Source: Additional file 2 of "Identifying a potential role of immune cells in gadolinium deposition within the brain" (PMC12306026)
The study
The authors ask whether human immune cells can take up gadolinium-based MRI contrast agents, and how such cells interact with a cultured model of the human blood-brain barrier.

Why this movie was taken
It illustrates the flow assay with human peripheral blood mononuclear cells (PBMCs) from a blood donor. They are superfused over a layer of brain microvascular endothelial cell-like cells made from human induced pluripotent stem cells, stimulated beforehand with TNFα and IFNγ. The caption does not say whether these PBMCs received contrast agent. Phase contrast, 10x objective, no fluorescent marker; single panel. Images captured every 10 s; printed clock (mm:ss) from 00:00 to 21:30. Labels give the phase: accumulation (0.1 dynes/cm², about the first 4 min), then shear (1.5 dynes/cm²) to the end. Red arrow: flow direction. Green, yellow and magenta circles, added by the authors, mark individual immune cells chosen as examples of behaviour categories. No scale bar is visible in the supplied frames.

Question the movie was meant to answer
How do PBMCs behave on the endothelial-like layer at low flow and after flow is increased?

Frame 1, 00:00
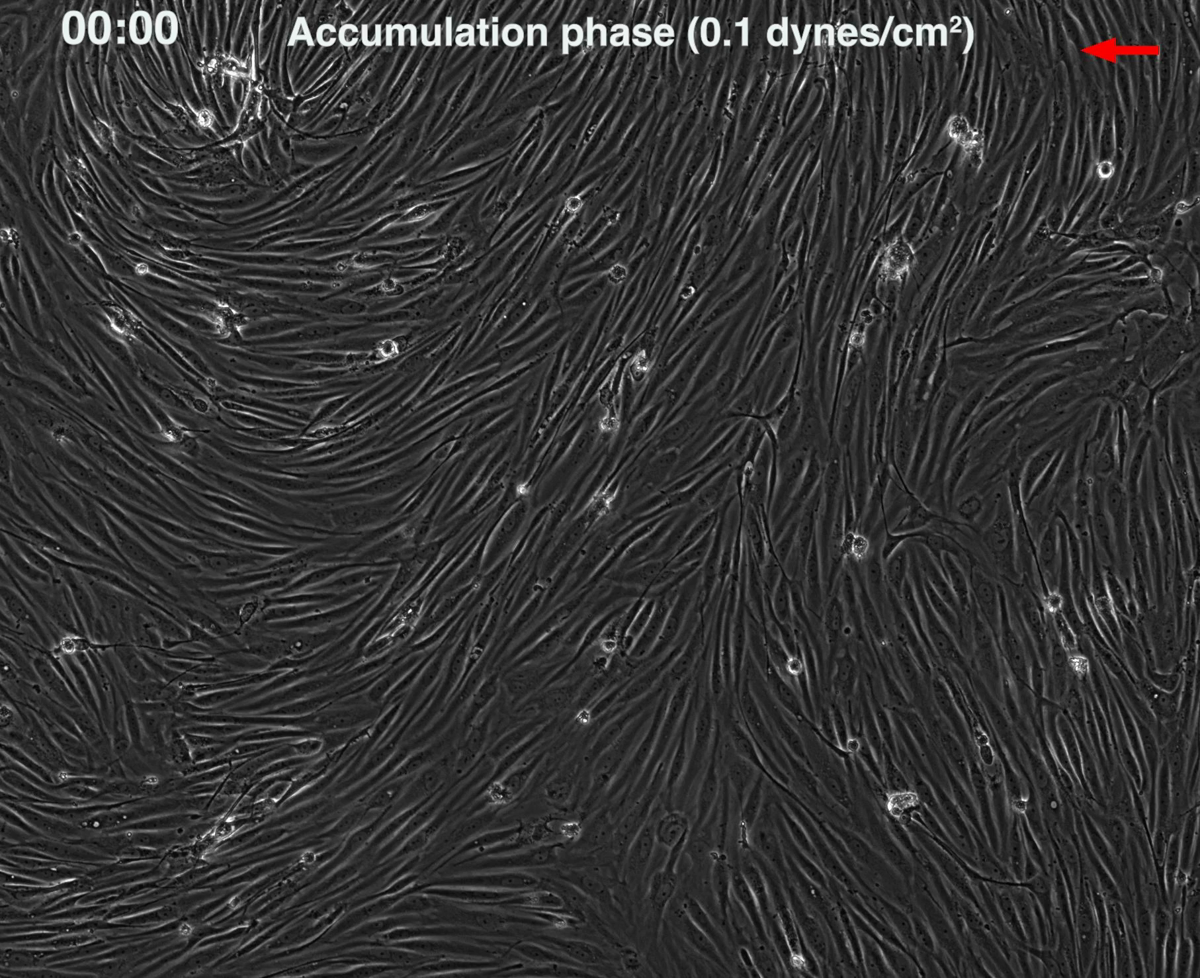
The endothelial-like cells form a confluent, inflamed vessel wall in culture, waiting for immune cells to arrive. They are slender and packed side by side in swirling domains that follow no common flow axis, so local cell packing, rather than the flow, probably set their orientation. A few dark, branched cells seem to lie across the layer.

In other endothelia, TNFα and IFNγ raise ICAM-1, VCAM-1 and chemokines on the surface facing the flow. Passing lymphocytes and monocytes are slowed by selectins or by α4 integrin binding VCAM-1. Chemokine signals then activate their integrins; on brain endothelium LFA-1 on ICAM-1 and VLA-4 on VCAM-1 then give firm arrest, followed by polarising, crawling and sometimes passage across the layer (PMC8121105). None of these molecules is visible here. The experiment first lets PBMCs settle and bind under weak drag, then raises shear 15-fold to test which bonds hold and what the attached cells do next.

At this moment no PBMC is visibly arriving. The bright bodies on the layer, granular, clumped or (near the upstream side) smooth and round, are probably rounded or dying cells of the culture and their debris. One frame cannot strictly separate them from early PBMCs, but movement will help.

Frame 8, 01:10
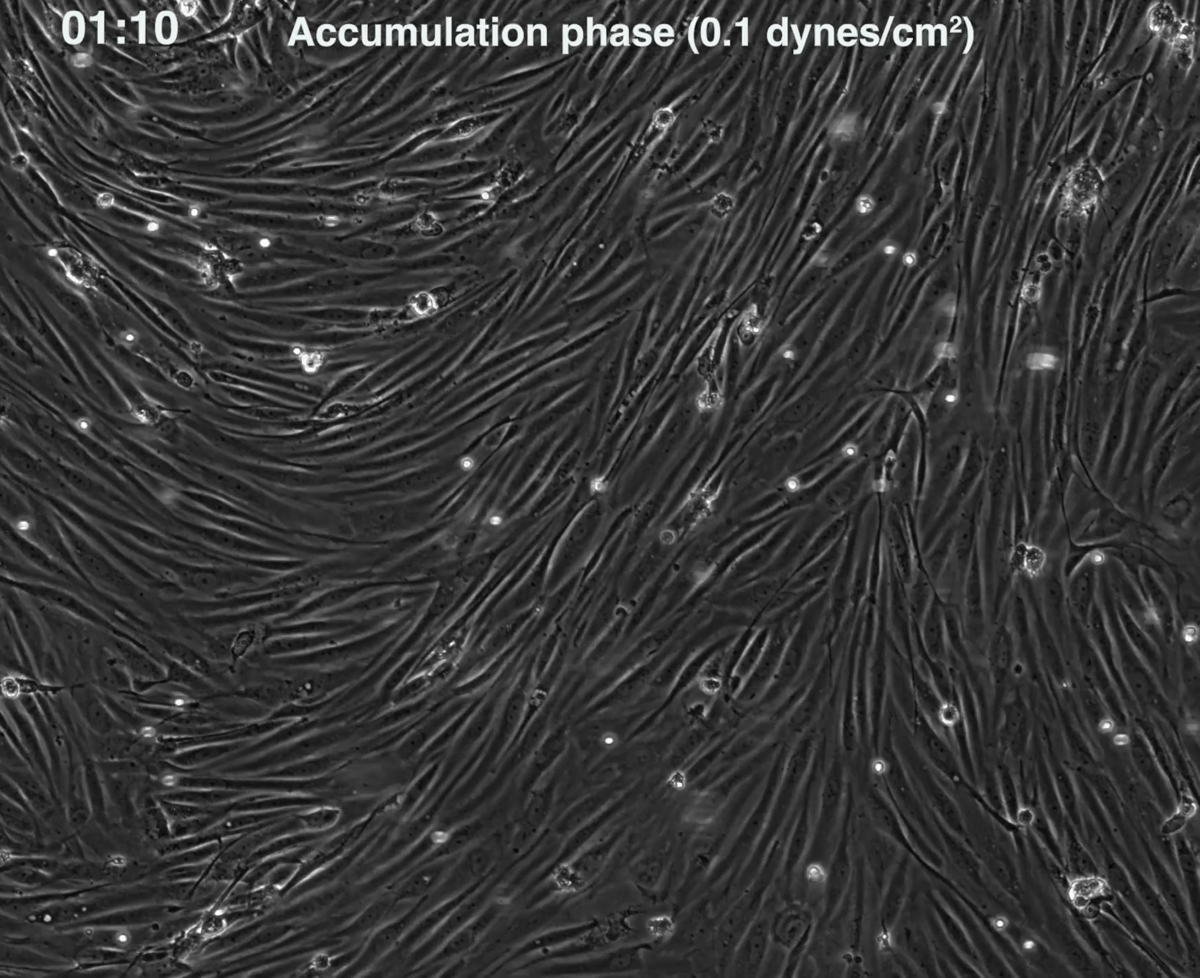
The PBMCs have reached the inflamed layer. Until about 00:40 the endothelial-like cells had the surface essentially to themselves; faint moving cells appear at 00:50, and at 01:00 many PBMCs cross as short streaks along the flow axis, blurred by their own motion during exposure. By 01:10 dozens are sharp, round and phase-bright just above the layer, while others still streak or pass out of focus higher in the channel.

The sharpening shows that many now travel in the slow fluid near the wall, where they can touch the layer. It does not show that they are bound: one frame cannot separate arrest from slow rolling or drifting, and none has clearly spread. One large, lobed bright body, perhaps two or three PBMCs together, now lies below a granular clump in the downstream half, on a site that was empty at 01:00.

The endothelial-like cells keep their packing; their landmarks move apart because the view is slowly enlarging, not because they migrate.

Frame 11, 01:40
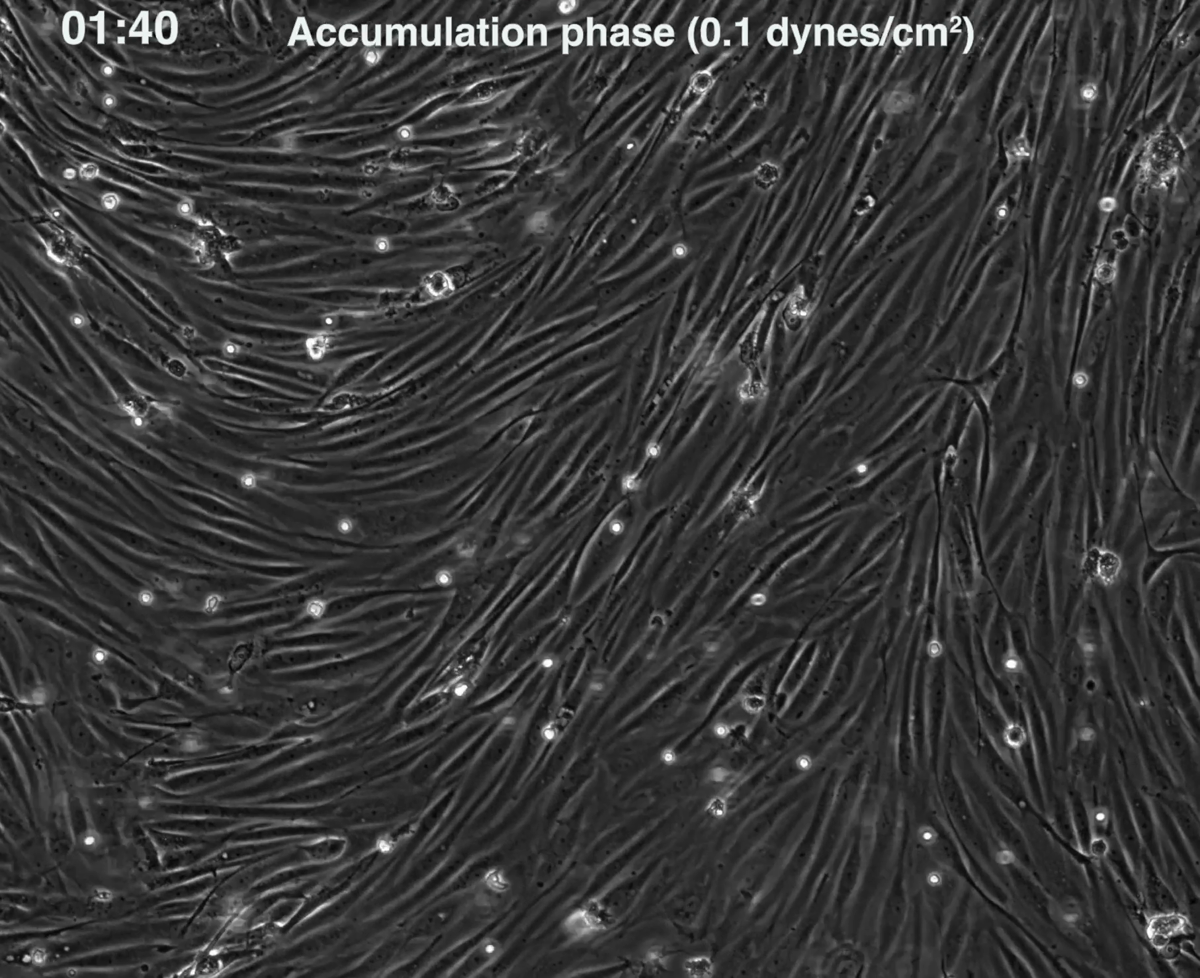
PBMC delivery continues, but contact with the inflamed layer is still mostly brief. Measured against endothelial landmarks, nearly all the smooth, phase-bright PBMCs sharp at 01:10 have left their places by 01:20, and other cells sit elsewhere in each later frame. In the central part of the layer, about 80 of 85 sharp PBMC sightings between 00:50 and 01:40 last a single frame. Blurred cells still pass higher in the channel.

At this weak shear, unbound cells near the wall can probably drift tens of micrometres per second, so 10 s sampling cannot separate drift from rolling or brief tethering. The first lasting capture is the large ring-like, lobed body near a granular clump. It landed at 01:10 on an empty site and has kept its place to 01:40, so it is a PBMC or small PBMC cluster rather than part of the culture. Its several contacts may help it hold. No PBMC clearly spreads.

The endothelial-like cells keep their packing; their landmarks move apart because the view is gradually enlarging, not because the layer is stretching.

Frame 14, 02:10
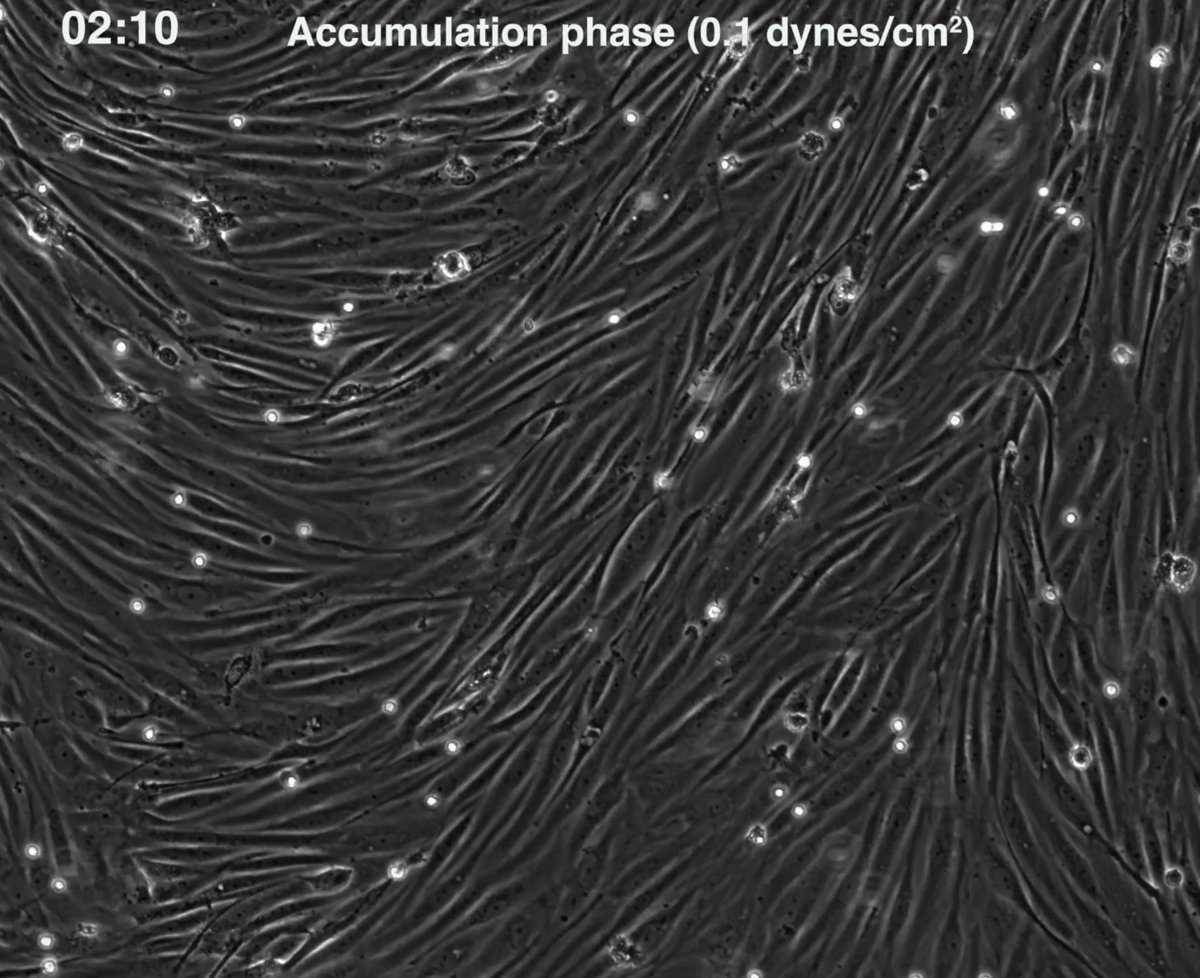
A few PBMCs are now held by the inflamed layer, although most still only pass over it. The clearest is one in the centre of the layer, beside a small, dark, curved body: the site was empty at 01:40, a round phase-bright cell occupied it at 01:50, and it kept that position relative to its neighbours through 02:10. The ring-like body near the granular clump still holds, and two round cells in the downstream half have kept their places since 01:40. The bright body at the lower tip of the long central strand also stays, but it was already there at 00:00 and belongs to the culture. Meanwhile most sharp PBMCs change position between frames.

Such holding for 20–30 s in flow suggests bonds strong enough to resist weak drag, perhaps α4 integrin–VCAM-1 or LFA-1–ICAM-1; on inflamed human brain endothelial models both integrin families had to be blocked to stop arrest (PMC10204262). Very slow displacement or a long tether remains possible. The held cells stay round, so there is no clear spreading. Close pairs and a small group downstream could be PBMCs sticking together or chance neighbours.

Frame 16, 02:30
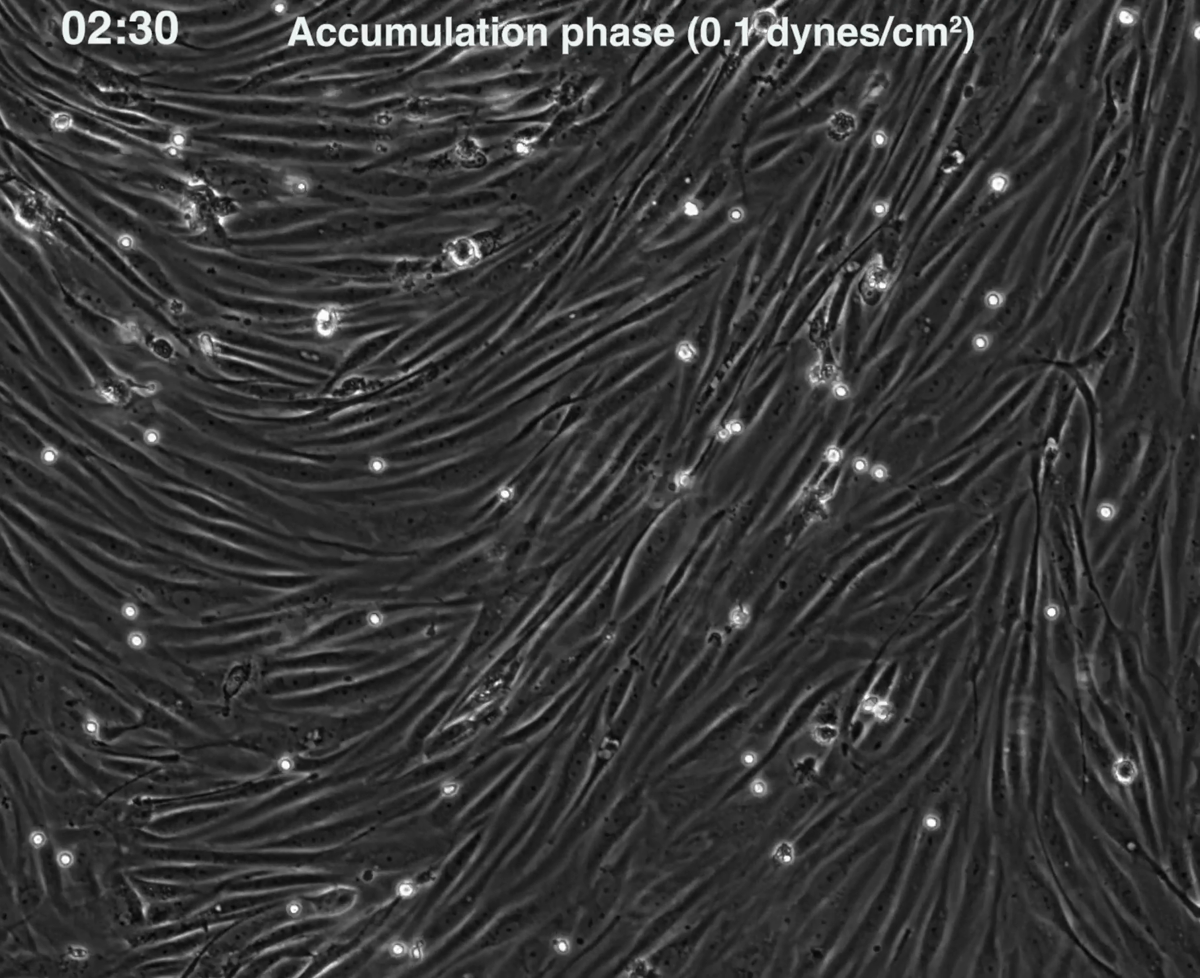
The inflamed layer is adding to its small set of held PBMCs, while most cells in the stream still pass on. The central cell beside the dark curved body has kept its place for the whole interval, as has a second one at the tip of a bright strand nearby, first seen at 02:10. New holds begin at 02:20: a textured cell in the central domain and one near an upper granular clump both keep their positions to 02:30.

On the long central strand, a second PBMC appears beside one already present at 02:10, and the two are still together at 02:30. The held cell may slow or catch the newcomer, but shared local adhesiveness or chance is possible. Other contacts are brief: two PBMCs beside a lower granular body at 02:20 are gone by 02:30.

Ten to twenty seconds of holding suggests multiple bonds, probably integrin-supported, though not yet proven against stronger drag. The cell beside the dark curved body is losing some of its brightness, but none has clearly spread.

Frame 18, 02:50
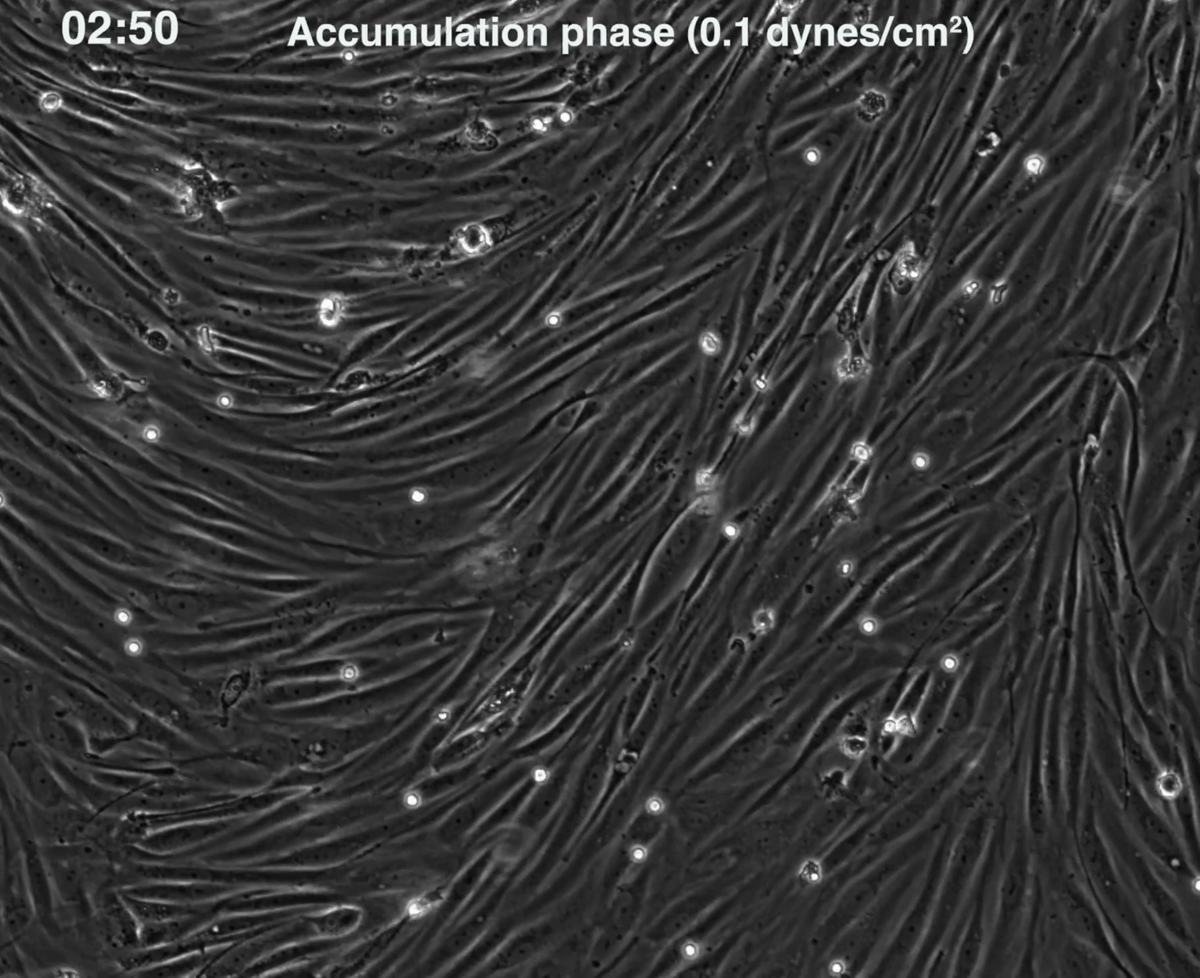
The inflamed layer holds its few captured PBMCs while most others stay in transit, so accumulation is slow and selective. The cells beside the dark curved body and at the bright strand tip keep their places, as do the two holds begun at 02:20. A round PBMC in the upper downstream domain has held since 02:30 and one in the side domain since 01:40. A new hold starts at 02:40 beside a lower central dark body.

Many contacts fail within 10 s. The bright newcomer beside the cell along the strand is gone at 02:40 while its partner remains, so that pair was short-lived. Two neighbours of the strand-tip cell also leave, and another PBMC touches the ring-like cell only at 02:40. Proximity to a held cell is therefore not enough for capture; newcomers probably still need their own activated integrin bonds to the layer.

One captured cell may already be going beyond arrest. The PBMC beside the dark curved body, smooth and bright a minute ago, now has a dark, textured centre while its neighbours stay sharp, so it is probably beginning to flatten. The others stay round.

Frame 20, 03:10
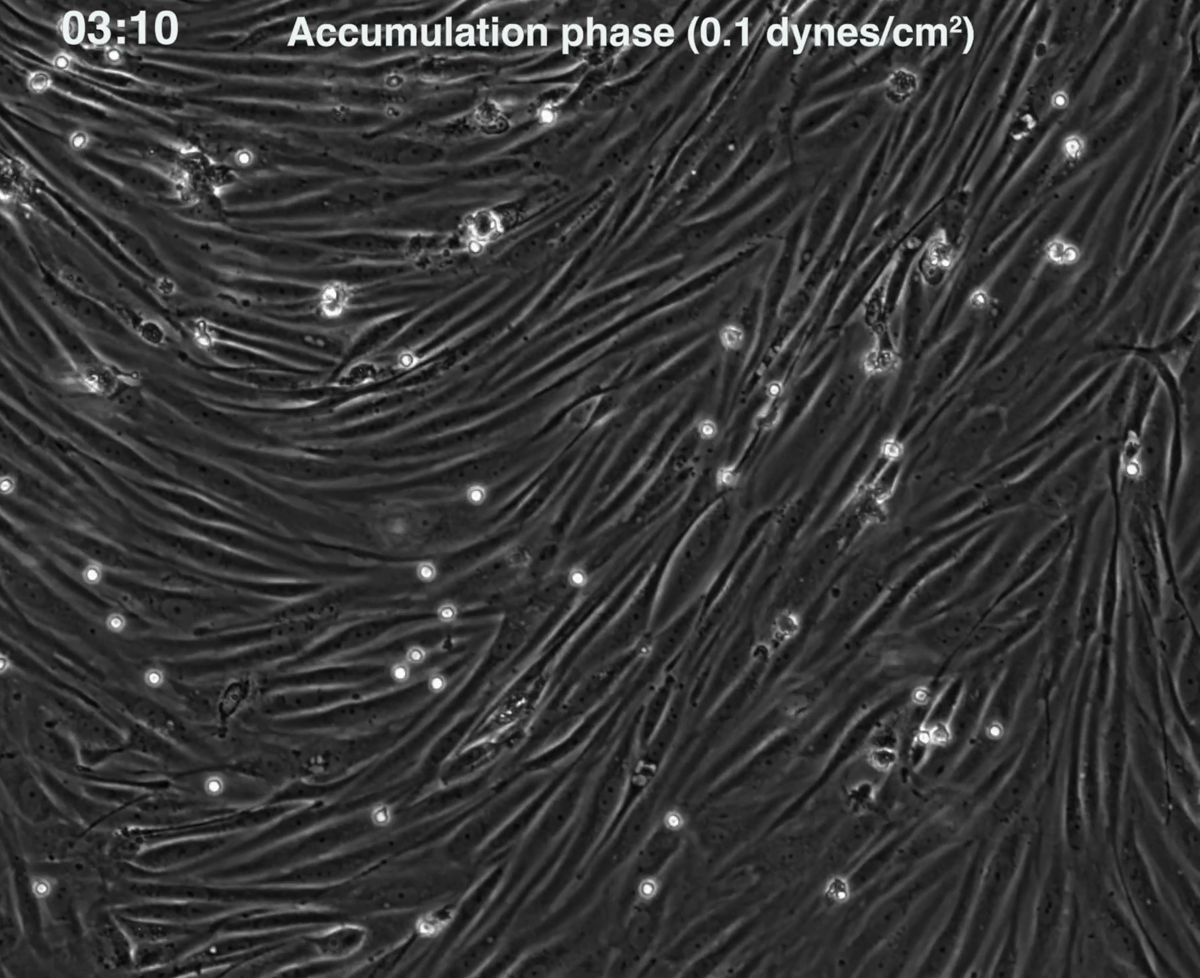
The inflamed layer keeps its captured PBMCs under weak drag, while the passing stream continues to turn over. The cells beside the dark curved body and at the bright strand tip hold their places through 03:10, as do the textured central cell and the one near the upper granular clump. Another, beside a lower central dark body, has kept its place since 02:40, and a touching pair that appeared at 03:00 stays together to 03:10.

Many encounters remain brief: the PBMC on the long strand loses a neighbour by 03:00 and has another by 03:10. The loose group in the broad central domain and two single round cells just above it are new at 03:10, so they are not yet evidence of capture.

Two held cells are changing shape. The one beside the dark curved body stays dim and textured with an enlarged outline, consistent with flattening through integrin-linked actin remodelling. The one on the strand, held since 02:10, looks dimmer and longer; it may be flattening too, although overlap with the strand could look similar. No held cell clearly crawls.

